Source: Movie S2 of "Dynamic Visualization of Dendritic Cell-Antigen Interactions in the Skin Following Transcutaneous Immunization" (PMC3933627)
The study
The authors apply peptide vaccines to the skin of living, anaesthetised mice, with or without microneedle pretreatment and with or without a lipid nanoparticle carrier (cubosomes), and image vaccine and skin antigen presenting cells by two-photon microscopy.

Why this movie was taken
It follows one treated site, lower-back skin of a CD11c-EYFP reporter mouse, hair removed, pierced with a microneedle array and then given cubosomes loaded with TMR-SIINFEKL, a fluorescent ovalbumin peptide. Red is the peptide, green is EYFP in CD11c+ cells, blue is collagen. Bright yellow is hair follicle autofluorescence. Top: 3D view, scale bar 200 µm. Bottom: XZ cross-section (depth vertical), scale bar 100 µm. Methods: z-planes 5 µm apart, a stack every 5 min, imaging starting 30-40 min after application. The printed clock runs 00:00:40 to 00:05:50; its units are unsure, but probably mean 40 to 350 min, although the text gives imaging up to 240 min.

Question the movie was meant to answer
Where is the vaccine in microneedle-treated skin, does its distribution change over time, and where are the CD11c+ cells relative to it?

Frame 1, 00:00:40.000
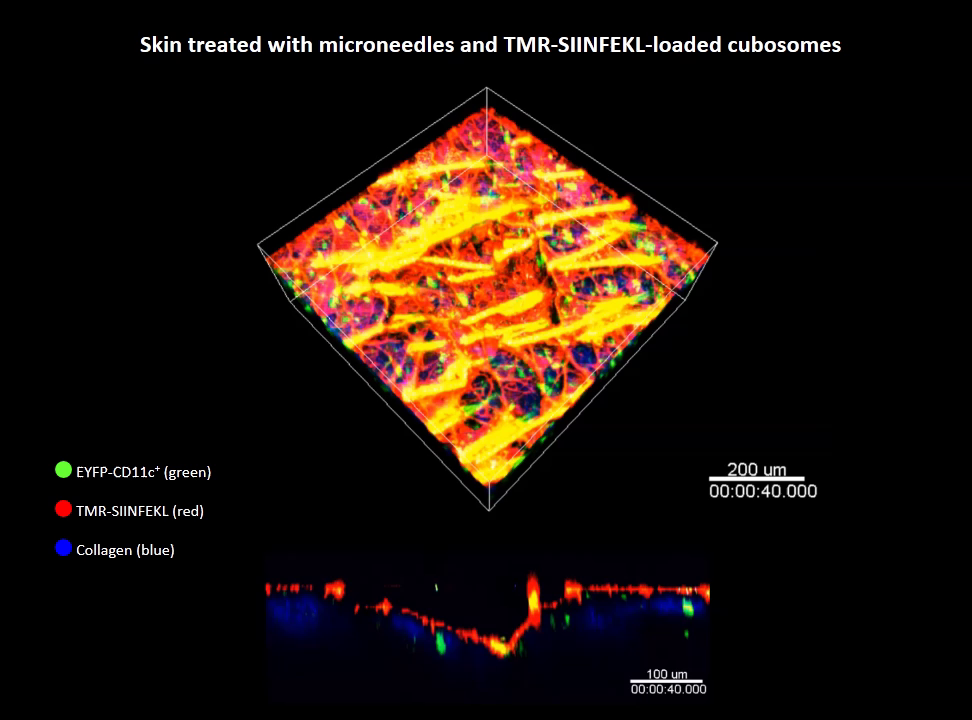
The skin keeps peptides out mainly with its stratum corneum, a sheet of dead, lipid-embedded corneocytes. Beneath it lie the living epidermis, only a few cells thick in mice, and the collagen-rich dermis. CD11c+ antigen presenting cells, mostly Langerhans cells in the epidermis and dendritic cells in the dermis, sample antigen and can carry it to lymph nodes. SIINFEKL is presented on MHC class I to CD8 T cells, so the vaccine must first reach these cells. Microneedles breach the barrier, and the cubosomes are meant to help the peptide through; the experiment asks whether it then spreads and meets them.

At this first time point, already at least half an hour after application, the peptide coats the surface as a thin sheet and follows it down into a depression about 300 µm wide and 85 µm deep. The space inside carries no peptide signal, so the depression is lined, not filled; air or unlabelled fluid probably occupies it. It is broad for a needle track, so it may be dented skin with a microneedle channel or follicle at its deepest point. The lining casts no visible halo into the collagen, so most detectable peptide remains at the interface. Its net-like pattern probably reflects pooling in skin furrows and around corneocytes. CD11c+ cells lie just beneath this lining, some within tens of micrometres, so the depression brings antigen down to their level. Uptake is not shown: hair and follicle autofluorescence mimics overlap, and TMR cannot distinguish free from cubosome-bound peptide.

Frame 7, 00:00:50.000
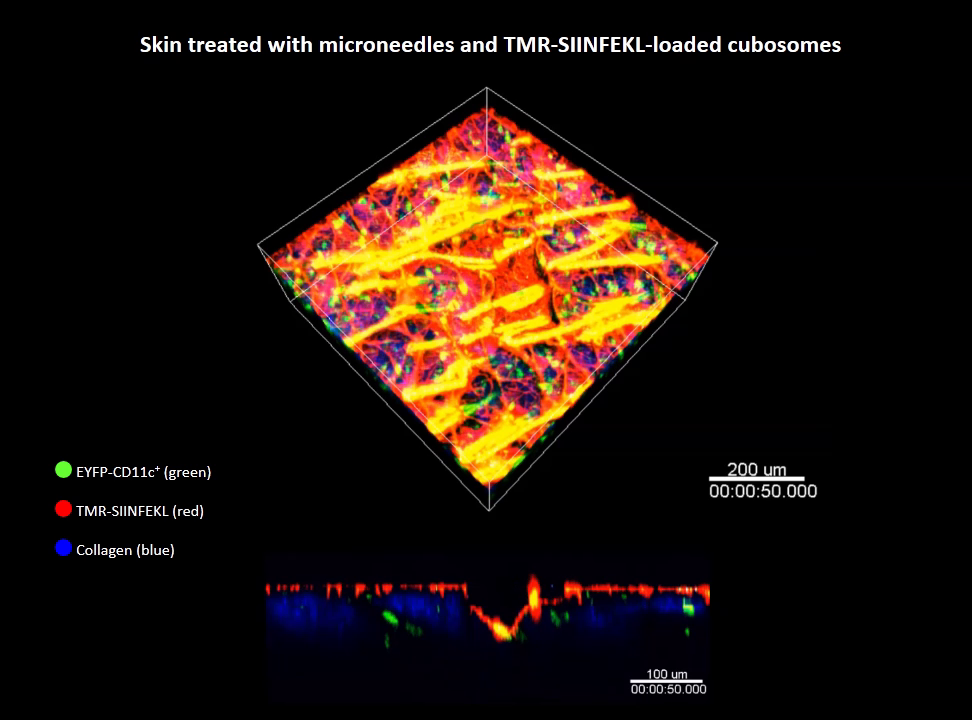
The pit narrows sharply as the skin on one flank rises. Its long, gentle slope becomes a level surface with collagen close beneath, leaving a V roughly 100 µm across where the depression spanned about 300 µm. Most of the narrowing happens by 00:00:45, and by 00:00:50 the floor has risen by about 15 µm. The opposite flank and the hair beside the pit barely move, so a shifted section is unlikely. Elastic recoil, swelling of hydrated tissue or settling against the coverslip could each lift the flank; the movie cannot separate them. The broad slope was therefore deformed skin, and only the remaining V is a candidate microneedle channel.

The peptide layer rides up with the surface and still forms no halo in the collagen. Its new short downward spikes probably mark furrows or folds rather than diffusion. CD11c+ cells under the lifted flank now lie tens of micrometres below peptide-coated surface; tissue motion probably carried them, so their changed positions are not evidence of migration.

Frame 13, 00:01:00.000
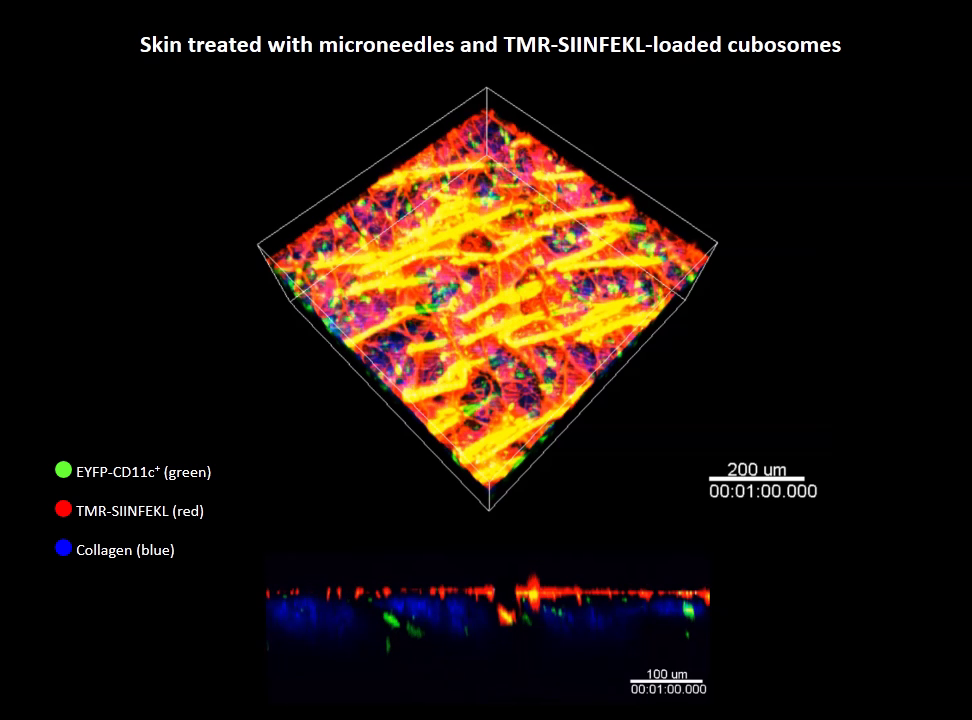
The pit closes further, this time from both sides. The V first tightens by 00:00:55, mainly as its earlier-raised flank advances, then the flank beside the hair lifts level with the rest of the surface. Only a slot roughly 30 µm wide remains, and its floor is nearly 30 µm shallower. In the 3D view, the smooth sunken patch gives way to skin with the same furrowed peptide net as its surroundings. The raised skin ends in one flat plane, which favours settling against the coverslip, perhaps as trapped fluid or air leaves, though recoil or swelling could contribute. Much of the V was therefore also deformed skin.

The bright deposit below the slot is the lining of the pit floor, carried up with the tissue; a thin strand of peptide still joins it to the surface on the hair side. It may be retained peptide, but its saturated core could include hair autofluorescence. The collagen still shows no peptide halo, and the deeper CD11c+ cells away from the pit hold position, giving no sign of recruitment.

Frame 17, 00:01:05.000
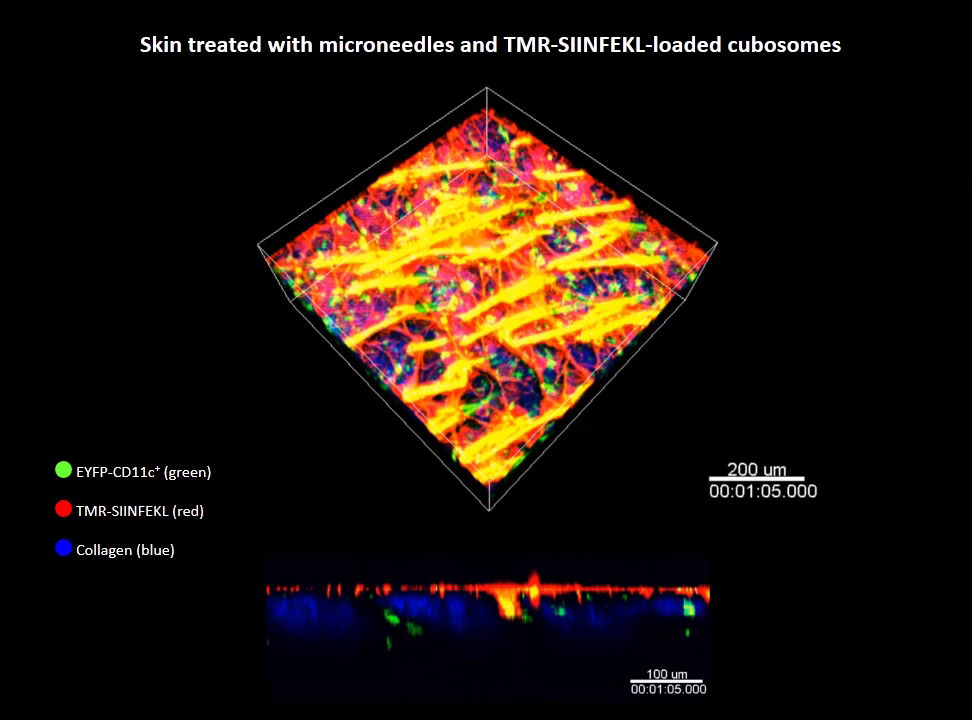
The last of the depression is gone, and peptide-channel signal roughly 30 µm wide now fills the slot. The surface layer bridges it and runs down to the deposit on the old pit floor, about 45 µm deep. The floor itself hardly moves as the empty space above it fills, and the plug is as wide as the former gap, which favours formulation flowing in, perhaps as trapped air escaped, over two coated walls meeting. A microneedle channel or a follicle opening could hold such a plug; its saturated core, beside a hair, may include autofluorescence. The surrounding collagen still shows no halo, so this is local filling, not detectable spread through dermis.

Elsewhere, the peptide film thins to furrow lines over several patches, opening windows onto collagen and CD11c+ cells. The film probably redistributed as the skin settled, unmasking cells already there. Deeper CD11c+ cells in the section hold position, with no sign of recruitment to the plug.

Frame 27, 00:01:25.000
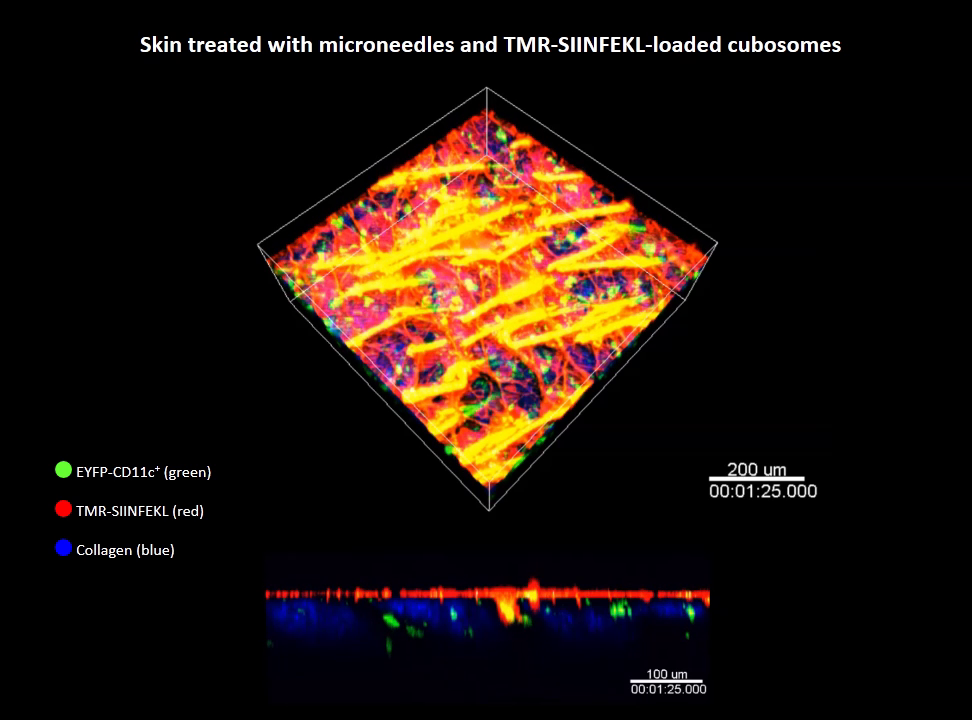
The peptide plug has stopped filling. It keeps its depth of about 45 µm below the surface film, and its lower end looks a little narrower. Rapid settling has given way to near-stasis, and the collagen beside the plug still shows no peptide halo. Formulation filling a gap therefore has not become detectable spread through dermis over this interval, though peptide too dilute to detect could still be diffusing.

Film, plug and deeper CD11c+ cells all sink together by roughly 5 µm, about one z-step, which points to drift of the tissue or focus rather than cells crawling deeper. The film looks more continuous in the section, yet in the 3D view it thins along one edge, so this is probably redistribution or a slightly different plane, not more peptide.

New CD11c+ profiles enter the section from about 00:01:15, some 20-30 µm below the film, while another fades. Landmark cells in the same section hold their sideways position within a few micrometres and mostly keep their brightness, so sideways drift explains this poorly and local movement or reorientation of single cells is likelier. None gathers at the plug.

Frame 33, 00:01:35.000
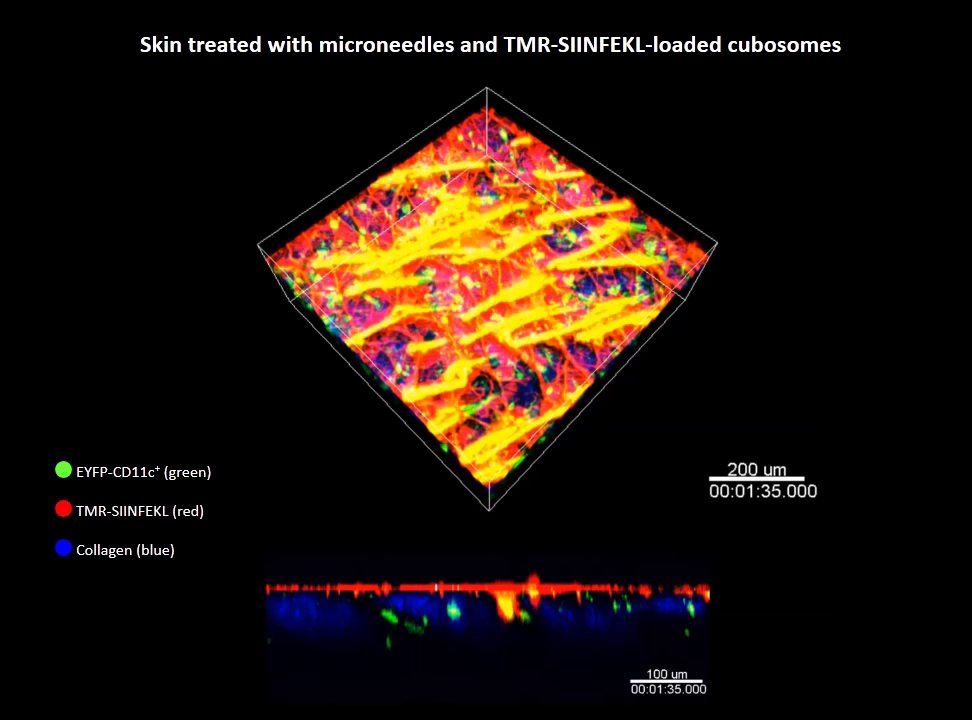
The skin has stayed nearly static apart from a small reversal of its earlier sinking. Film, plug and deeper CD11c+ cells all rise together by about 5 µm, roughly one z-step, between 00:01:25 and 00:01:35. A shared shift that reverses supports drift of the tissue or focus over active cell movement. The plug keeps its width and its depth of roughly 45-50 µm, and the collagen beside it still shows no peptide halo, so it behaves as a retained depot.

One CD11c+ group about 20 µm below the film shrinks to faint points, while another profile nearer the plug grows brighter. Either could be cells moving or reorienting; the other cells in the section hold their sideways places, so a shared drift is the weaker explanation. In the 3D view the peptide film covers the surface slightly more completely, with uncovered collagen windows falling from about 15% to 12% of the area. That is probably formulation spreading at the surface, since no matching gain appears in the dermis in this section.

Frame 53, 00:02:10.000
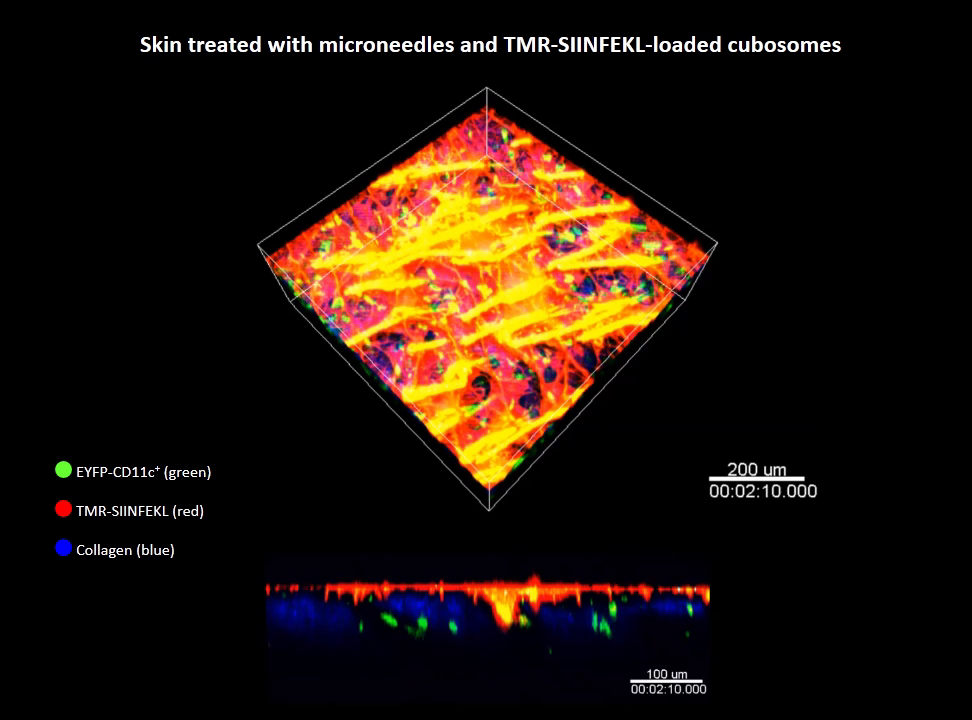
The peptide film now builds up around the plug. From about 00:01:50 its underside thickens and grows more short downward spikes, and by 00:02:10 a bright shoulder joins the plug to the film beneath the neighbouring hair. In the 3D view more collagen windows narrow, leaving about 9% of the surface uncovered. Formulation is probably re-pooling in furrows and around the hair base, perhaps soaking into hydrated stratum corneum; a brighter optical section could look similar.

The plug tip lies roughly 12 µm deeper below the film top, but the CD11c-channel profile beside it sinks about 7 µm and a landmark CD11c+ cell farther along the flank about 5 µm, while the film top stays put. Skin sinking away from the film therefore explains a good part of the deepening, and the collagen still shows no broad halo.

New CD11c+ profiles appear on both sides by about 00:01:55, including a cluster roughly 120 µm from the plug and 30-55 µm below the film. They could be migrating, but none is tracked approaching the depot, so recruitment and uptake remain unshown.

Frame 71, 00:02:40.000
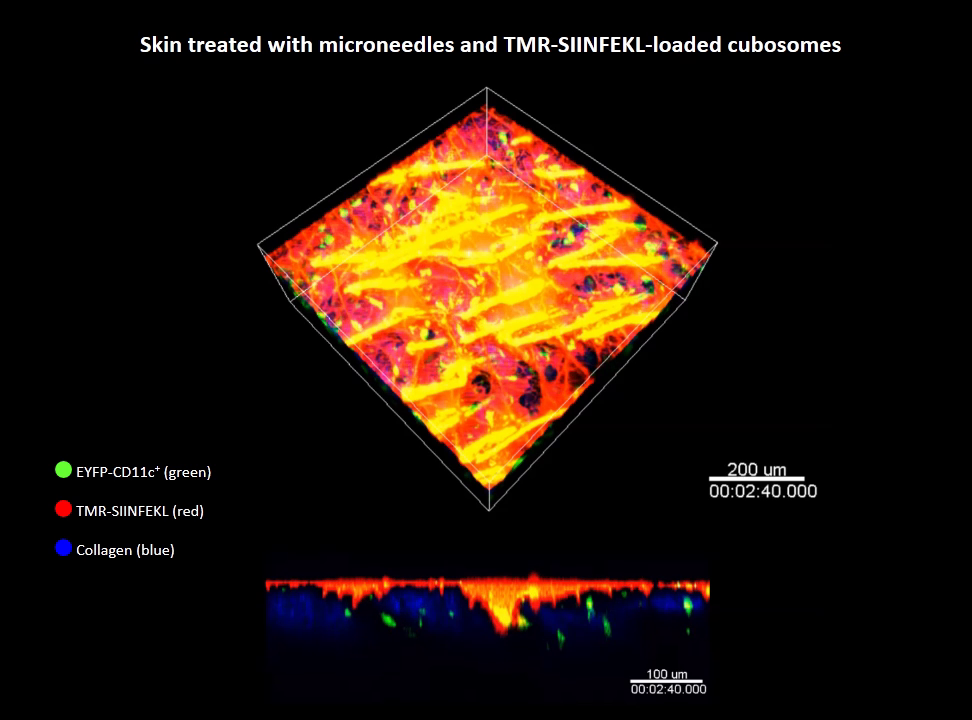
The skin under the depot now sinks away from the flat film, and the narrow plug becomes a funnel. Its mouth widens on both sides, toward and away from the hair, mostly by about 00:02:25, then more slowly. The tip goes from roughly 65 to 77 µm below the film top, but the CD11c-channel profile beside the tip goes from about 52 to 64 µm, so the peptide gains almost no depth relative to its neighbour. A landmark CD11c+ cell farther along the flank drops about 8 µm and the collagen under the second pool about 5 µm, while a distant landmark drops only about 3 µm. The gap over the old depression is thus reopening, partly by a rise of the film, and formulation fills it. The hair supports this: it had stuck up through the film, and peptide now covers it. Soaking into epidermis could add to the pool, but the sharp edge against collagen shows no broad diffusion through dermis.

In the 3D view the film covers more collagen windows and CD11c+ cells, so fewer visible cells there probably means masking, not departure. Beneath the film, some CD11c+ profiles fade, and one appears deeper, beyond the hair, by about 00:02:15. None is tracked toward the depot, so recruitment and uptake are not shown.

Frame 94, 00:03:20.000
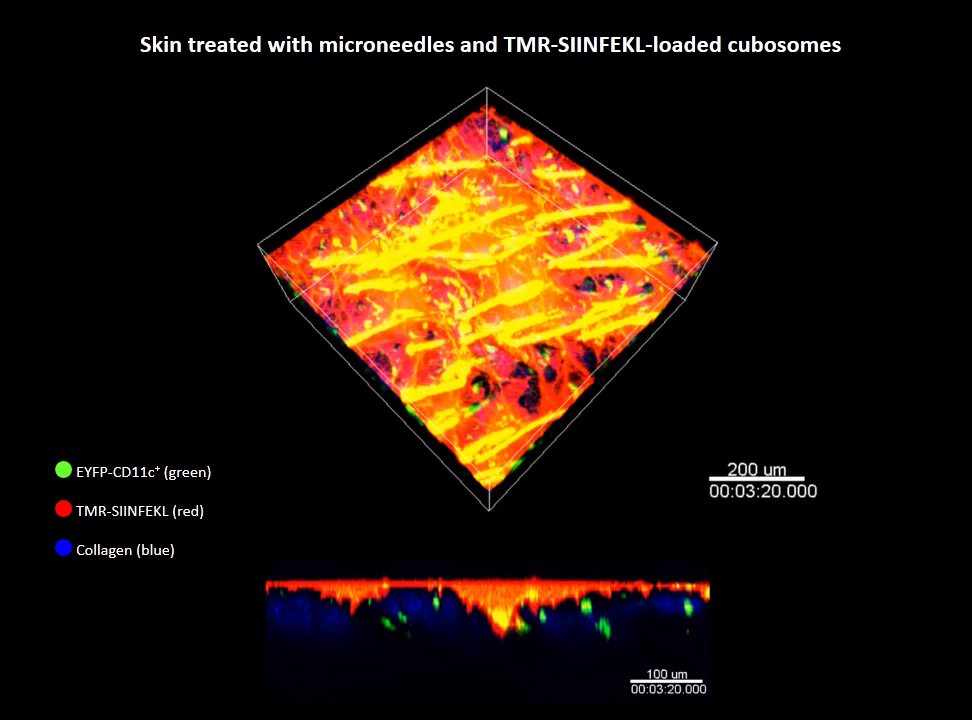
The peptide depot keeps growing, but more slowly and mostly sideways. The funnel's mouth spreads about another 10 µm along the flank away from the hair, while its tip deepens only about one z-step, to roughly 80 µm, with the film top steady. The CD11c-channel profile beside the tip sinks by a similar few micrometres, so tissue displacement still accounts for most of the deepening. Spikes on the depot's underside merge into a smoother wedge, and a smaller pool farther along that flank also becomes fuller. Formulation is probably still filling the space between skin and cover, with soaking into the outer epidermis as a possible extra. The lower edge stays sharp against collagen, which still argues against detectable broad diffusion through dermis.

In the 3D view, the surface has reached a near-plateau: collagen windows stay at about 5% of the area, and a few near the lower hairs remain open. In the section, the CD11c+ group beyond the hair brightens and enlarges by about 00:02:55 without moving toward the funnel. A new profile lies roughly 25 µm from the funnel's hair-side edge by 00:03:20, and a deeper one has vanished. Local movement or reorientation is possible, but no tracked approach shows recruitment, and proximity does not show uptake.

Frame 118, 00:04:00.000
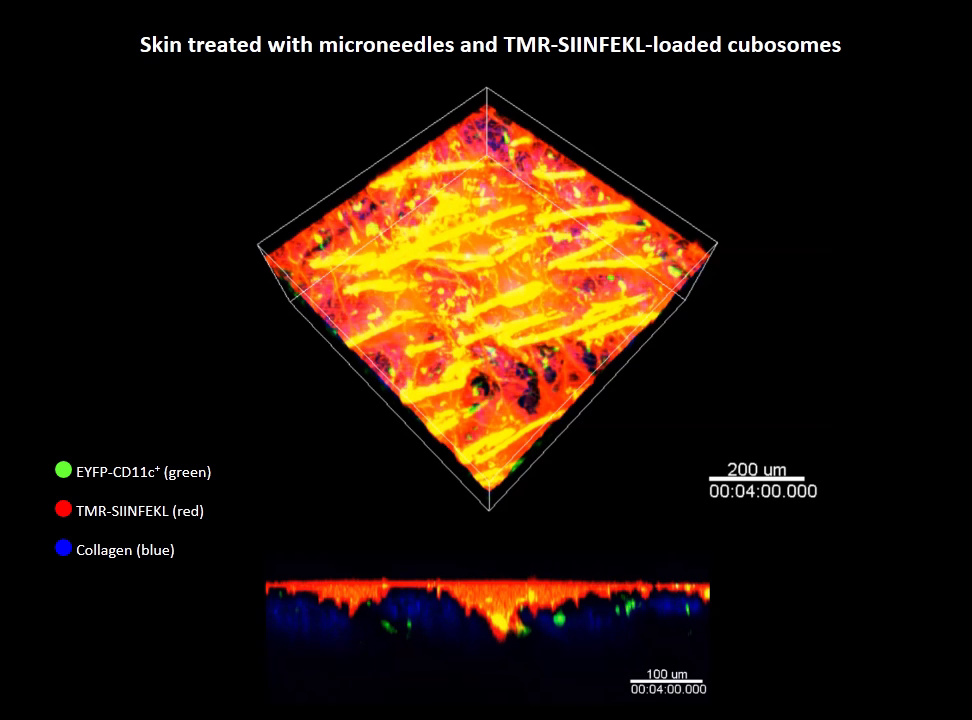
CD11c+ antigen presenting cells are now the most changeable part of the section, while the peptide depot nearly stops growing. The CD11c+ profile just beyond the funnel's hair-side edge appears to shift about 25 µm away from the peptide, mostly between 00:03:40 and 00:03:50. At 00:03:45 one elongated profile, over 20 µm long, bridges the two positions, and by 00:04:00 it is round again. Hair, film and the landmark profile at the funnel tip stay put, so drift explains this poorly. If the clock is in minutes, the speed is around 2.5 µm/min, plausible for a dermal dendritic cell, which averaged 3.7 µm/min in mouse ear where Langerhans cells were sessile (PMC2583051). One cell leaving the plane as another enters could look the same. Its direction gives no support to recruitment.

The group beyond the hair fades by 00:03:45, and smaller, shallower profiles appear farther out. Another CD11c-channel profile stays against the funnel near its tip, but it has kept its sideways place within a few micrometres all along, so it may be a resident cell or follicle autofluorescence, and the saturated core beside it prevents any reading of uptake.

The funnel deepens by only a few micrometres, as does the profile at its tip, and it still has no collagen halo. In the 3D view, a few windows open and close near the margins with little net change.

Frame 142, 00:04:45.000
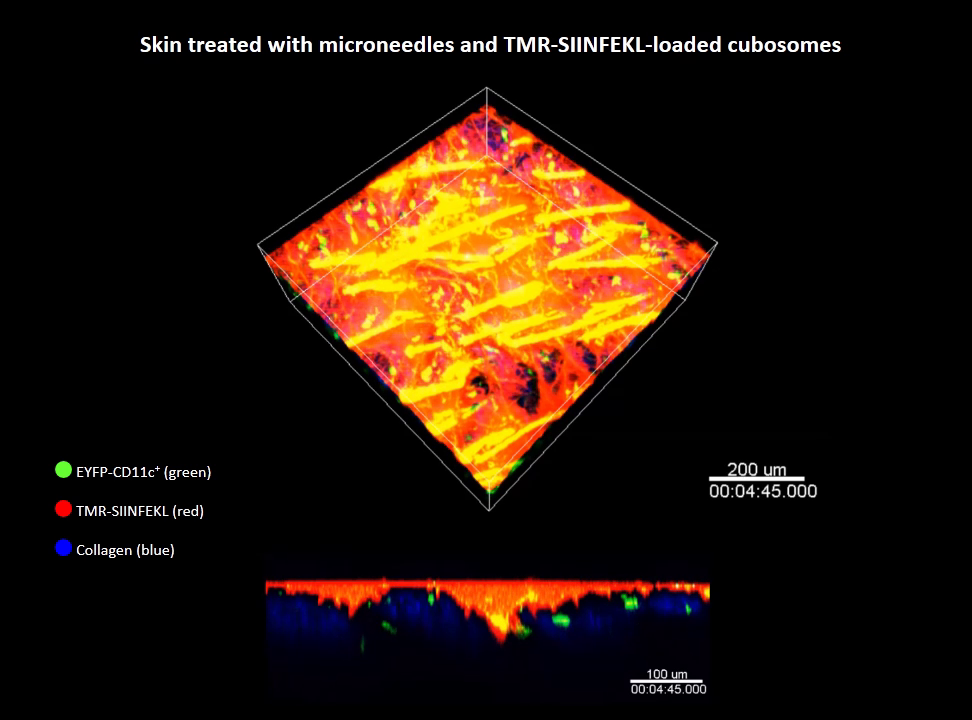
The peptide depot has reached a plateau while nearby CD11c+ cells keep changing shape. The funnel nearly holds its width, keeps its sharp edge and has its tip about 85 µm below the film top, still without a collagen halo. Supply may be slowing or the space between skin and cover may have stopped widening, since the landmark profile at the tip also holds its depth within a couple of micrometres; dilute peptide could still be leaving undetected.

The CD11c+ cell that seemed to move away from the funnel now stays within about 10 µm of its new position. It alternates between round and stretched profiles, consistent with a cell probing from one place, though tilting through the section could look similar. Beyond the hair, scattered profiles give way to one compact group by 00:04:45. Other profiles come and go, including one beneath the film between the two peptide pools and one roughly 90 µm deep; none is tracked toward peptide. The profile at the funnel tip persists without moving sideways, so it may not be a cell at all, and contact does not show uptake.

In the 3D view, windows along one margin open around 00:04:30 and close by 00:04:45. Such quick reversals suggest slight focus or tissue motion rather than film redistribution.

